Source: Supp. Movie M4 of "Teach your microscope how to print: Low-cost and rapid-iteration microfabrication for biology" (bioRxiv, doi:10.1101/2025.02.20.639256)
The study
The authors use a fluorescence microscope with a DMD (a micromirror light projector) to print micrometre-scale structures in 3D-printing resin, cast them in PDMS, and use the casts in several kinds of biological experiment. One use is imprinting circular wells into agarose to hold single C. elegans for long-term imaging.

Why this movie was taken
It is the example recording for the worm chambers. One egg, picked at the 2-fold stage, is placed in a well with OP50-1 bacteria as food; the well is inverted onto a gas-permeable imaging dish and sealed. Single panel, merged channels: brightfield (grey) shows the chamber and bacteria; green is myo-2p::GFP, marking the pharynx; red is eft-3p::mScarlet, marking somatic tissues; green and red overlap appears yellow. The printed clock (days, hours, minutes) runs from 0d00h00m to 2d10h10m over 350 frames, which works out at about 10 min per frame if evenly spaced. The bar by the clock appears to show progress. Scale bar 200 µm.

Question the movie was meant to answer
What happens to an individual animal, and to its size and fluorescence, in such a chamber over the recording, and does it stay in view?

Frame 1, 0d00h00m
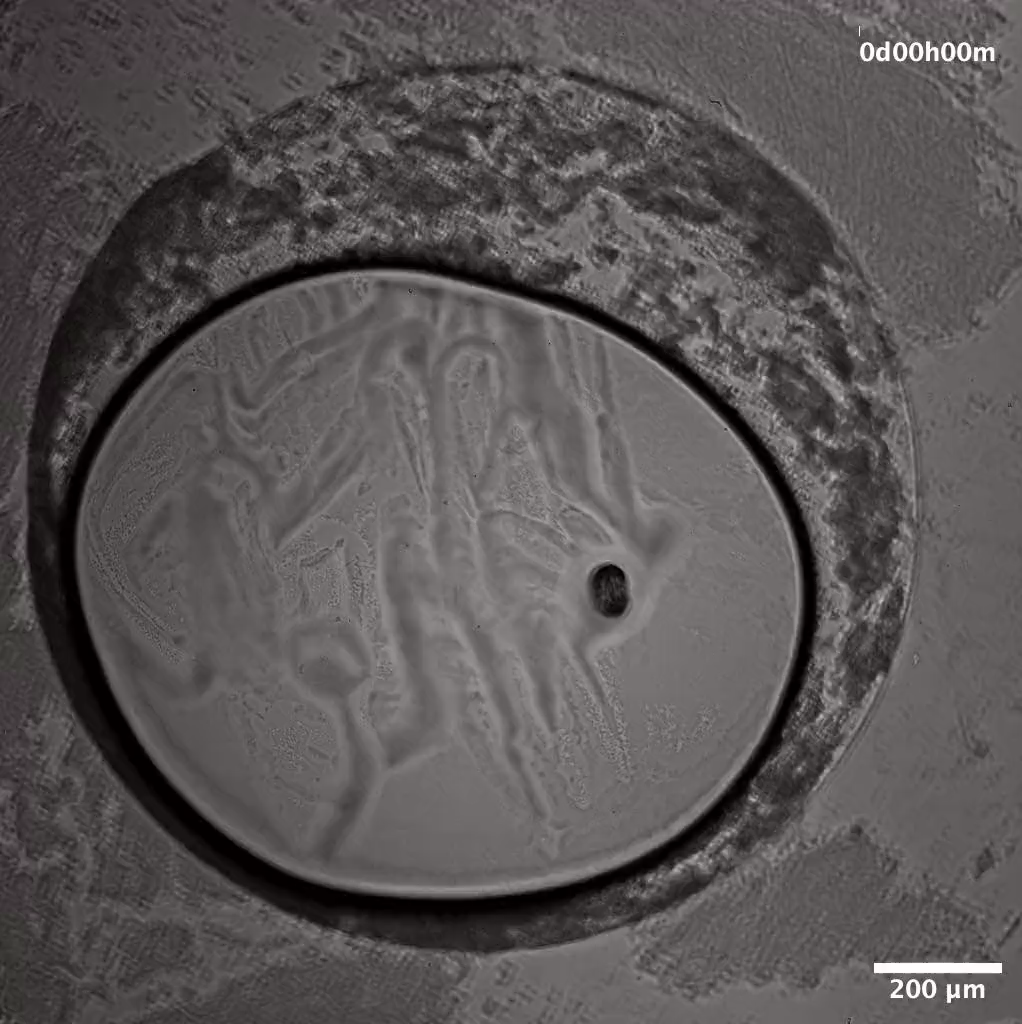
The system is a single *C. elegans* embryo sealed with its food in an agarose well, where one animal's development can be followed without losing it. At the 2-fold stage, the body is elongating inside the eggshell as epidermal cells change shape and the muscles begin to contract. At around 20 °C, embryos usually hatch several hours later, then feed by pumping bacteria through the muscular pharynx and grow through four larval stages separated by moults. The 58-hour recording could therefore reach late larval or young adult life. The experiment asks whether the animal hatches, grows and stays confined. myo-2p::GFP will report the pharyngeal muscle, while eft-3p::mScarlet will report the somatic tissues and so the body's extent.

The animal is probably still in its egg, the compact dark oval in the well. It looks larger than a typical 50 µm egg, perhaps because refraction or a surrounding liquid film thickens its outline. Neither reporter is visible, so expression is either low or below the display threshold. Granular patches, probably OP50-1, lie on the chamber floor and densely along the periphery. The sharp dark boundary between them is probably a liquid–air meniscus. No free larva or crawling track can be identified, so feeding has probably not begun.

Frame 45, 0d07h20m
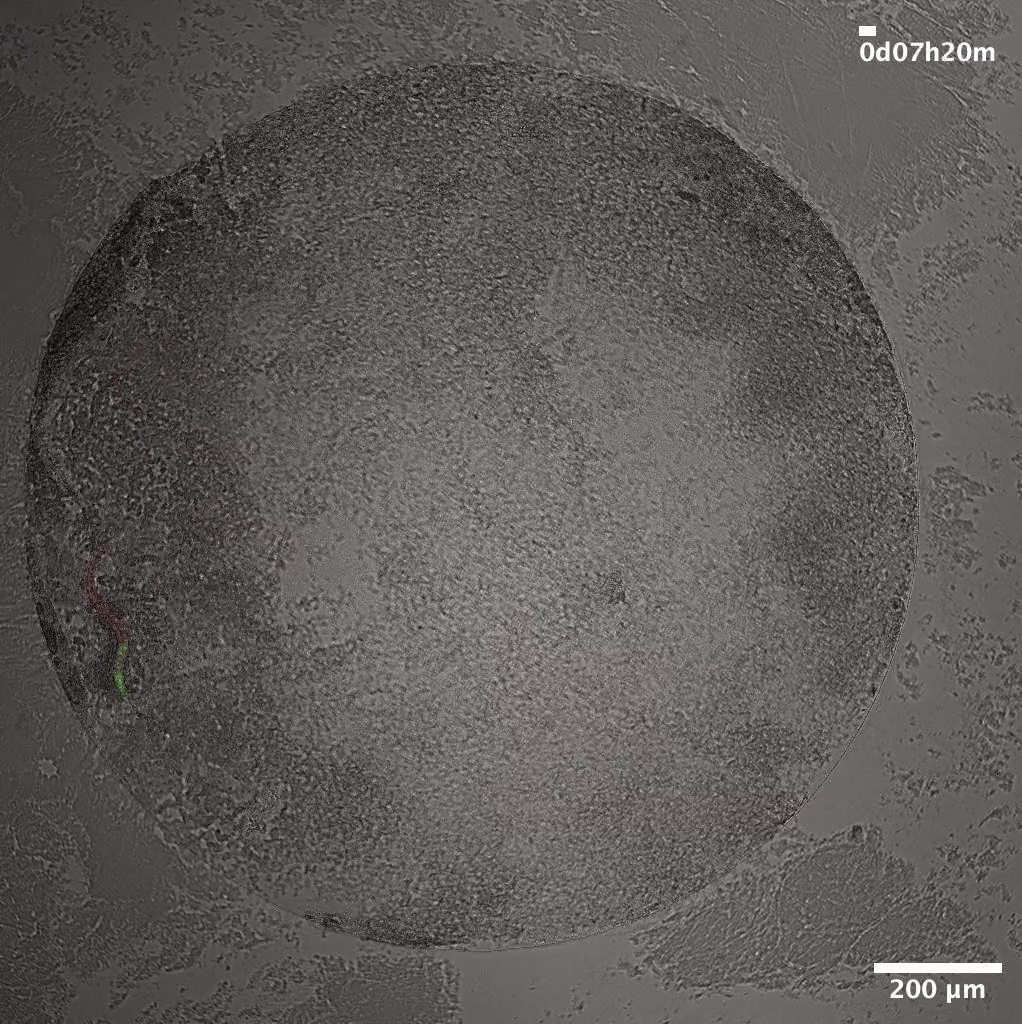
The embryo has hatched, between about 2h30m and 2h40m, and become a free L1 larva. At 2h30m a folded body still fills the shell; ten minutes later only a small residue, probably the empty shell, lies there and a slender worm is already out toward the wall. For roughly two hours the larva ranges over the whole chamber, then from about 4h30m it settles along one side where bacteria are dense. It stays confined. Its body is about 230 µm long, as expected for L1.

Both reporters were already faintly on inside the eggshell from about 1h, separating into distinct patches by 2h00m to 2h20m, so the embryo had begun making them before it hatched. They brighten in the free larva, probably as protein accumulates. myo-2p::GFP marks the pharynx, over a third of body length, and eft-3p::mScarlet the body behind it.

The meniscus bounded a trapped bubble, which vanished by 4h10m, probably as gas dissolved and escaped through the permeable base. OP50-1 now covers the floor more evenly, probably by spreading through the liquid and dividing. Food surrounds the larva, but pumping cannot be resolved.

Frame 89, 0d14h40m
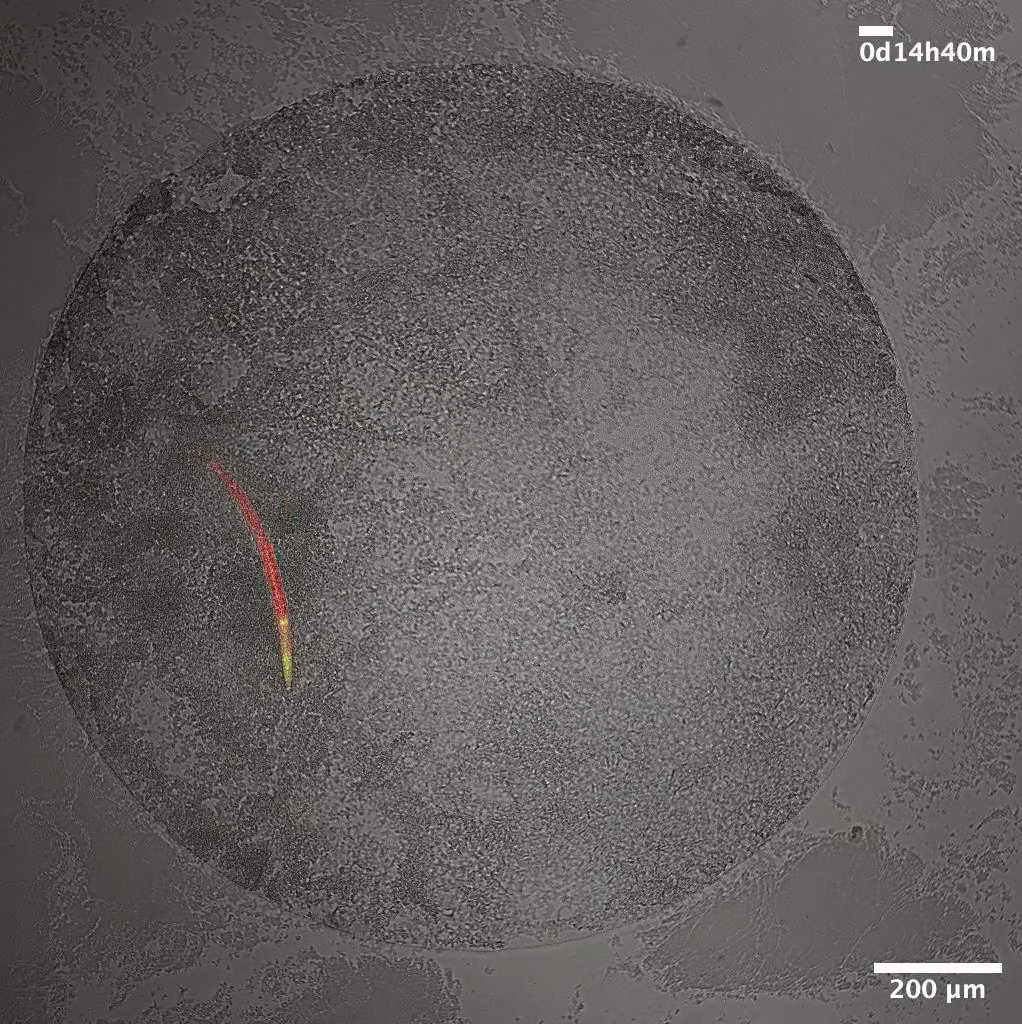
The larva is now growing rapidly, which means it must be feeding on the OP50-1, though pumping itself still cannot be resolved. Its body lengthens from about 235 to 380 µm, levelling off in the last half hour or so. About 12 h after hatching this fits the end of L1, which lasts about 13 h on average in agarose chambers at 25 °C (PMC9170734), but no shed cuticle or sustained quiescence yet marks the moult.

The pharynx lengthens less, from roughly 90 to 105 µm, so its share of body length falls from over a third to under 30%. In *C. elegans* larvae, much of this growth comes from cell enlargement, with some postembryonic divisions.

eft-3p::mScarlet brightens, most clearly by 13h30m, and increasingly overlaps myo-2p::GFP in the head. The head is known to express eft-3p::mScarlet weakly in young L1 larvae (PMC10661912), so this overlap probably reports reporter protein building up there, although focus contributes.

The larva moves between the wall and the inner floor on one side of the chamber, bending its head and body. It disturbs the bacterial layer locally, but plenty of food remains.

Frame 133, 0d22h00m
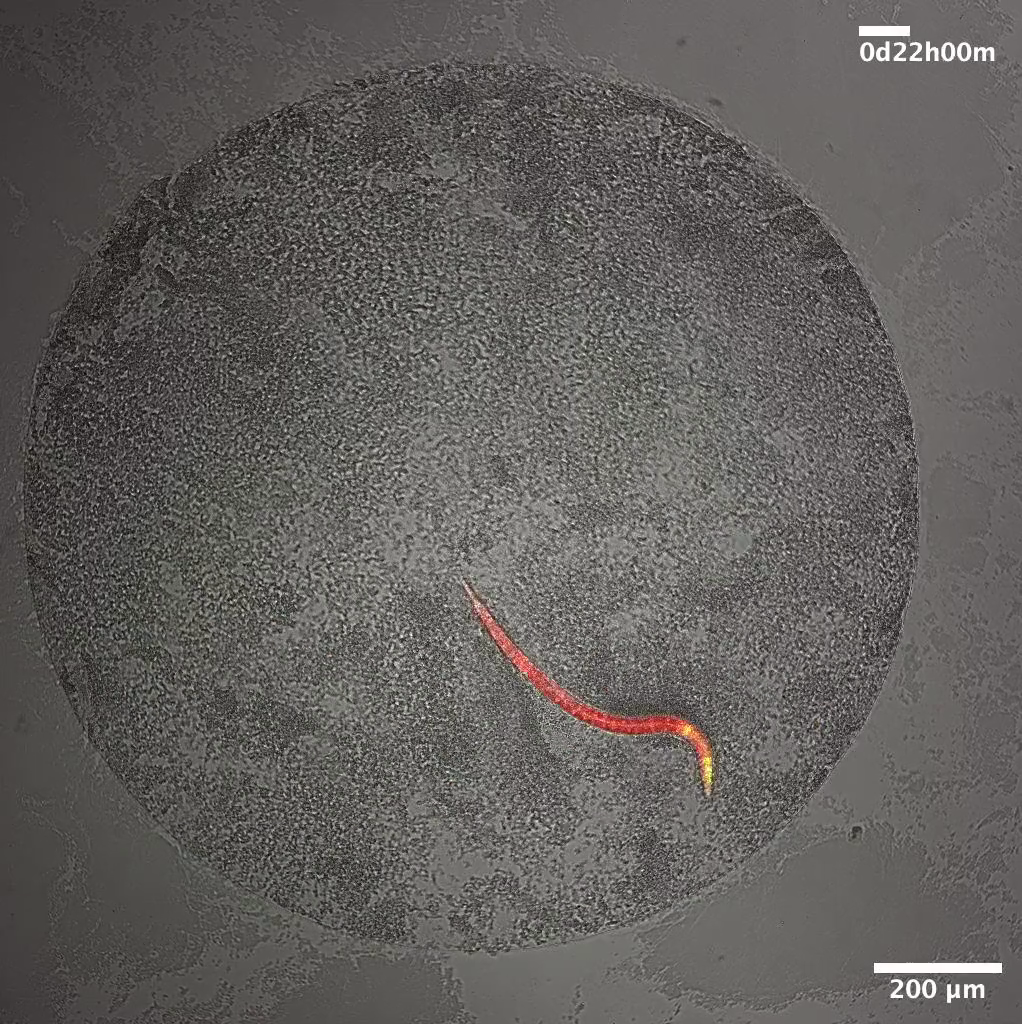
The larva has probably passed through its first moult and grown on into L2. Length stays near 380 µm until about 15h30m, and from 14h40m to about 15h20m the animal lies nearly straight, shifting only slightly between frames. By 15h40m it is bending again, and ten minutes later it has crossed to the far side. A growth halt with quiescence followed by renewed activity is what lethargus before shedding looks like, when *C. elegans* larvae stop feeding. The timing, 12 to 13 h after hatching, matches the end of L1 at 25 °C (PMC9170734). No cast cuticle is visible, so the moult remains an inference.

The larva then lengthens to about 440 µm by 16h10m and 570 µm by 22h00m, and visibly thickens. About 19 h after hatching this suggests late L2.

The pharynx gains only about 10 µm and is now roughly a fifth of body length. myo-2p::GFP resolves into the bulky front muscle and a separate terminal bulb, with a dimmer isthmus between them. eft-3p::mScarlet brightens as somatic tissue enlarges, probably from both thicker tissue and more reporter protein.

The larva now roams widely but stays in view. Gaps open in the OP50-1 near its current position, probably from ploughing and eating, yet food remains abundant.

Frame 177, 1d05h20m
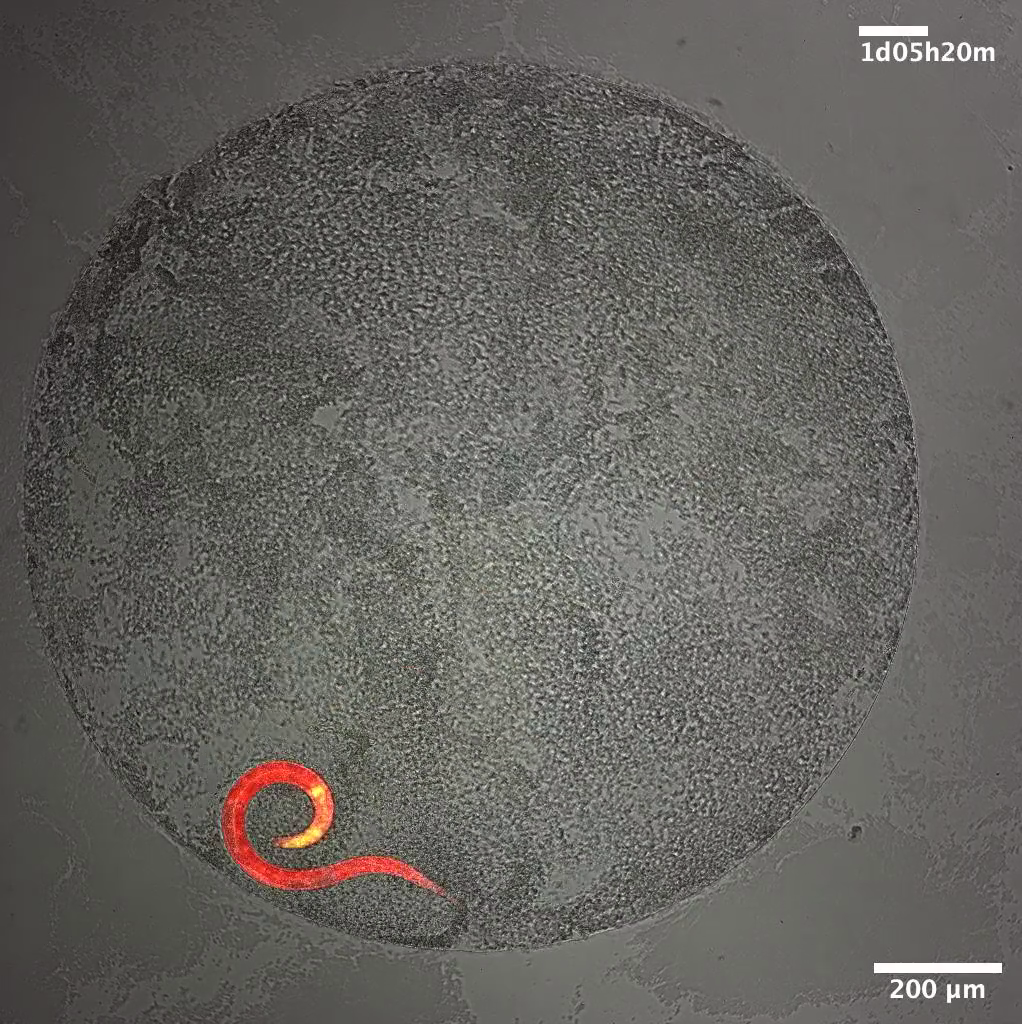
The larva keeps growing quickly, so it must still be feeding well on the OP50-1. Its body lengthens from about 570 to 800 µm, with almost no gain until 23h10m and then a fairly steady rise. That pause, with the body held straight at 22h30m to 22h40m, falls where the second moult is expected at 25 °C, about 21 h after hatching (PMC9170734). It is probably the L2 moult, but the animal changes direction during it and no cast cuticle is seen. About 27 h after hatching, the larva is probably in late L3. The gonad and vulva, which would settle the stage, cannot be resolved.

The pharynx again grows more slowly, from roughly 125 to 145 µm, or about 18% of body length. eft-3p::mScarlet strengthens along the thickening body and overlaps myo-2p::GFP more in the head, probably as more reporter-bearing tissue accumulates.

Body-wall muscles still bend the larva through deep waves, ending in a tight head-inward coil beside the wall. Its crawling ploughs the bacteria near the centre, but these gaps later partly refill, probably by mixing and bacterial division. Food remains abundant, and the animal stays confined.

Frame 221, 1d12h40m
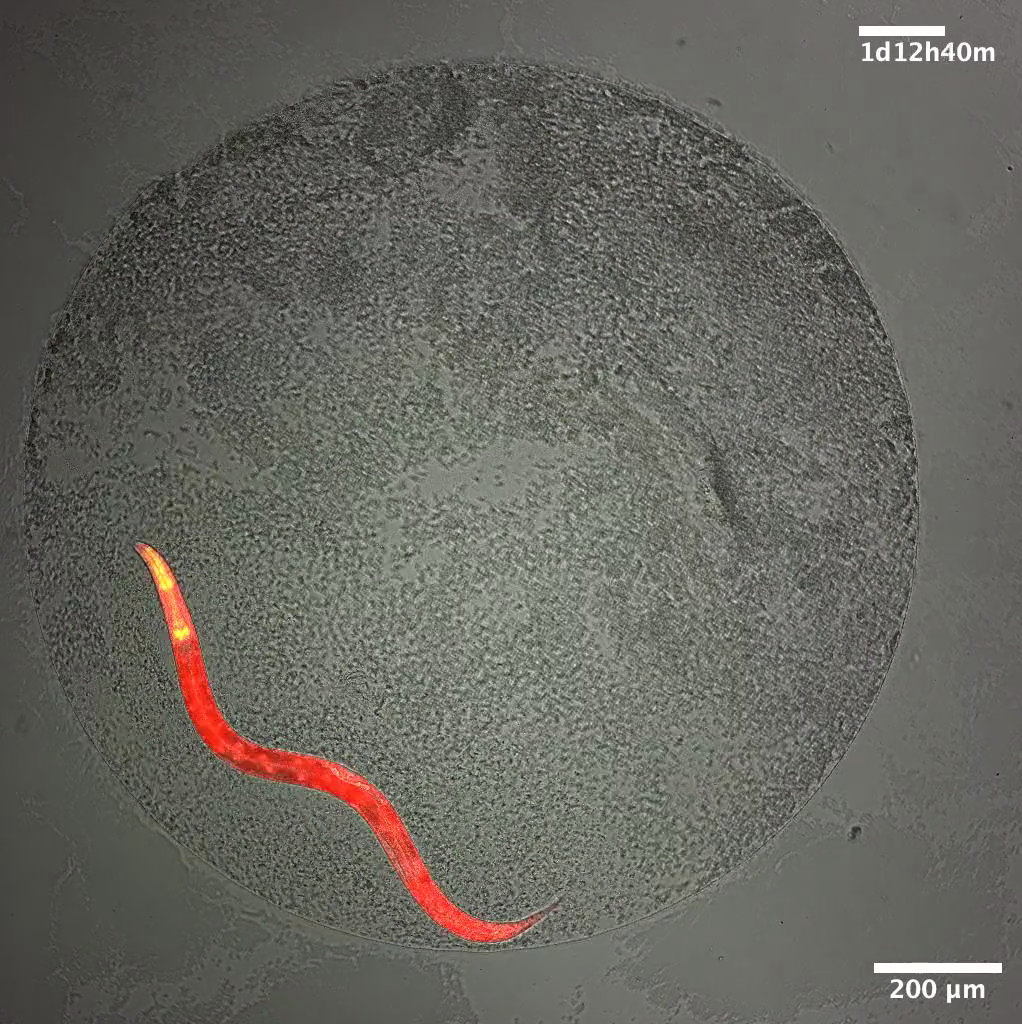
The larva has probably gone through its third moult and then resumed feeding, since length holds near 800 µm until about 1d07h00m and then rises to about 1010 µm. During the pause its body is held unusually straight, from about 1d05h40m to 1d06h10m, although it still changes place; by 1d06h30m it bends deeply again. This is about 27 to 28 h after hatching, close to the end of L3 at 25 °C (PMC9170734). No cast cuticle is visible. About 34 h after hatching, the animal is probably well into L4. No vulva or eggs can be made out.

The pharynx reaches about 150 µm, now some 15% of body length. eft-3p::mScarlet strengthens through the thickening mid-body, where darker patches become clearer. These may be the enlarging gonad, as germ cells often silence such transgenes, or the gut lumen, but neither is resolved.

The animal repeatedly reverses orientation along one side, its body-wall muscles making smooth crawling waves. A furrow in the opposite bacterial layer may record a visit between the sampled frames. OP50-1 remains plentiful despite thinner central patches, and the worm stays confined.

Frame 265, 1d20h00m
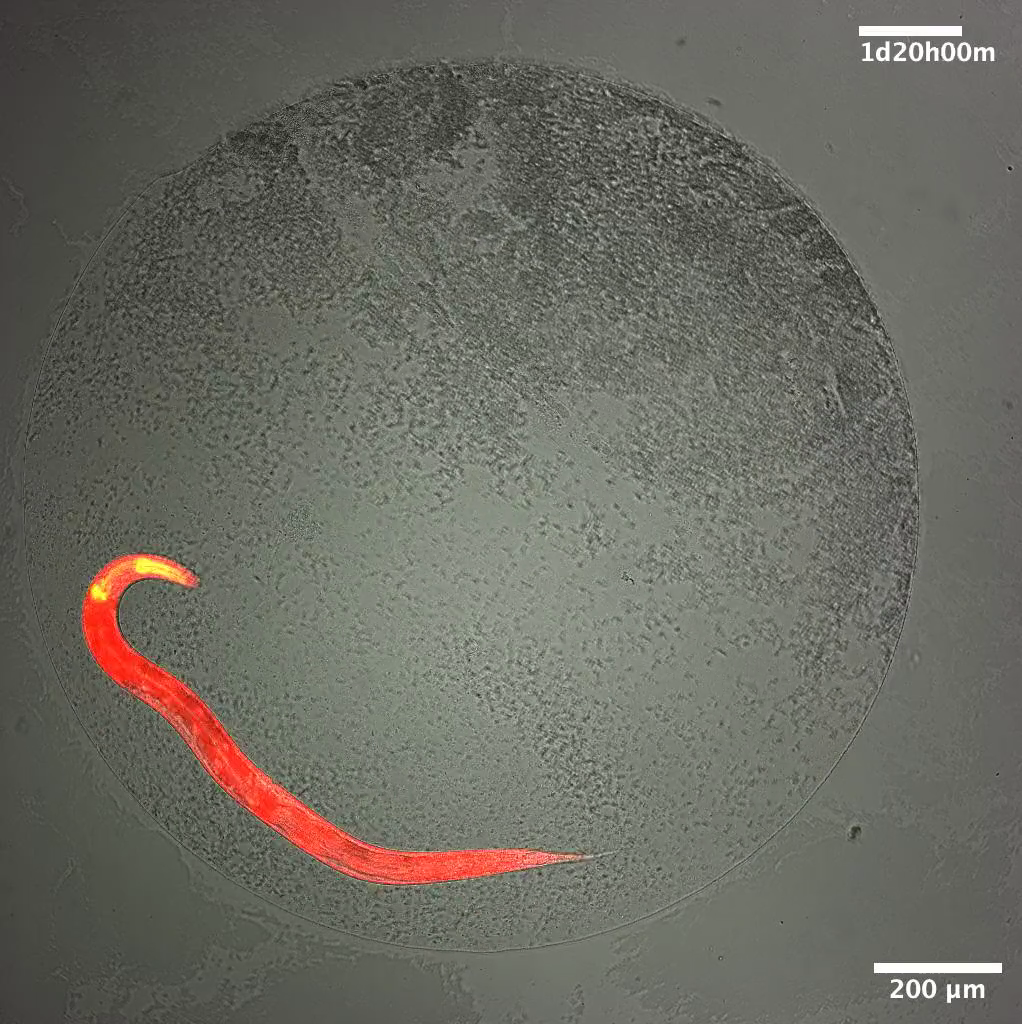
The worm has probably completed its last moult into young adulthood, and it is now clearing its food. Length rises from about 1010 to 1070 µm by 1d14h, halts there until about 1d16h50m, then reaches roughly 1240 µm as the body thickens. During the halt the animal still changes place, but its body is straighter and its bends shallower; before it, the worm reverses vigorously along one side. Halt and regrowth fit the L4 moult, about 38 to 39 h after hatching, as expected at 25 °C (PMC9170734).

A translucent strip with two edges, folded in places, lies in the bacteria from about 1d17h30m, clearest between 1d18h10m and 1d18h40m. It changes place and shape between frames, so it is probably the cast L4 cuticle being dragged about rather than a crawling track.

OP50-1 thins sharply after about 1d17h30m across the centre and the worm's side, with dense food remaining mainly opposite. A larger body probably eats bacteria faster than they regrow, though ploughing also displaces them.

The pharynx reaches about 170 µm, roughly 14% of body length. eft-3p::mScarlet fills a wider trunk with mottled dark patches, still consistent with gonad or gut. No laid eggs are visible, and the animal stays confined.

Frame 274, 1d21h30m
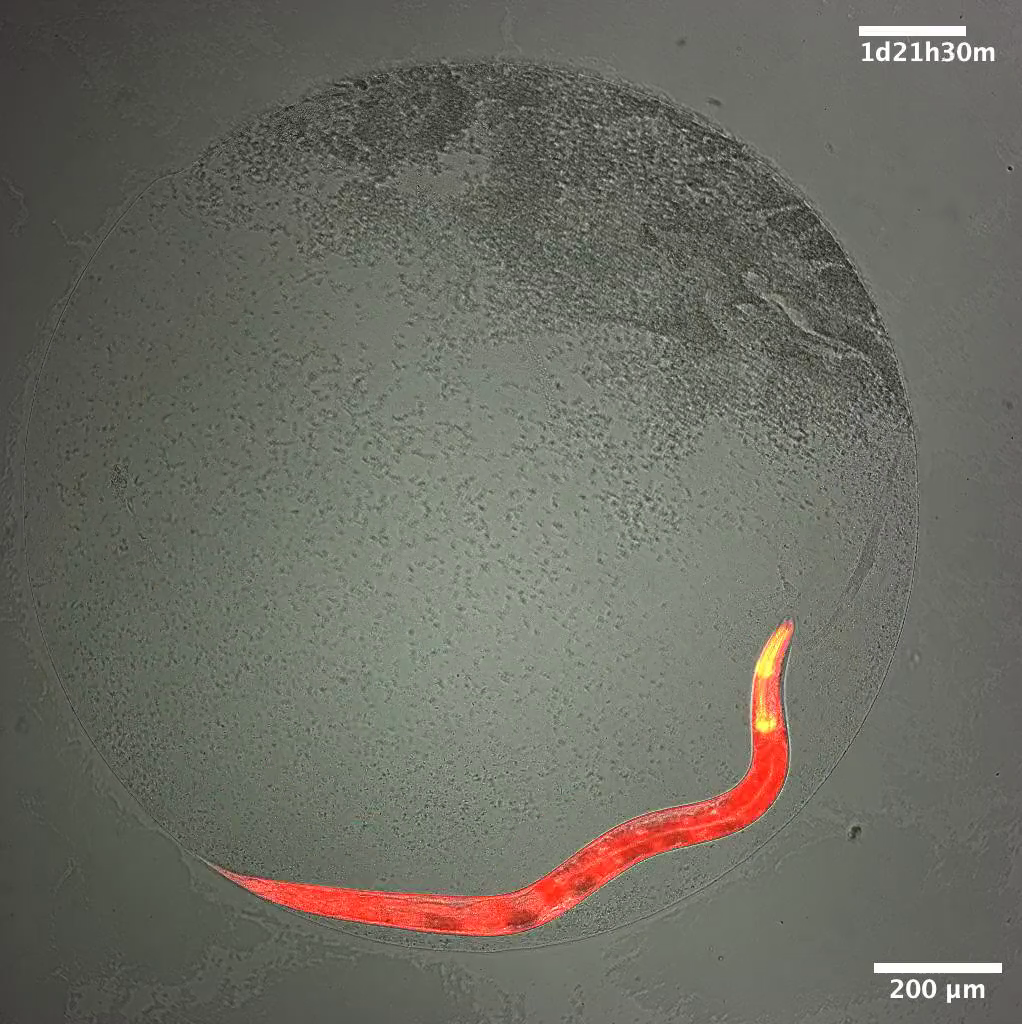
The young adult keeps searching and emptying its chamber while its lengthening slows. Length stays near 1200 µm, within measurement error of the start, and the pharynx holds at roughly 165–175 µm.

OP50-1 thins progressively along the animal's side, and the dense bacteria shrink back to the far wall. Until 1d21h20m the worm repeatedly reverses orientation in the depleted area. Within the next ten minutes it crosses to the opposite side, and new branching furrows appear in the dense layer. It has probably just ploughed through that reserve, perhaps to feed, though neither the visit nor pumping is captured.

In the mid-body, the dark patches in eft-3p::mScarlet become more discrete, forming a row by 1d21h20m. This strengthens the guess of a maturing gonad, possibly with oocytes or early embryos, because germline silencing would leave them dim. Gut contents remain an alternative. No laid eggs are visible, and the worm stays confined.

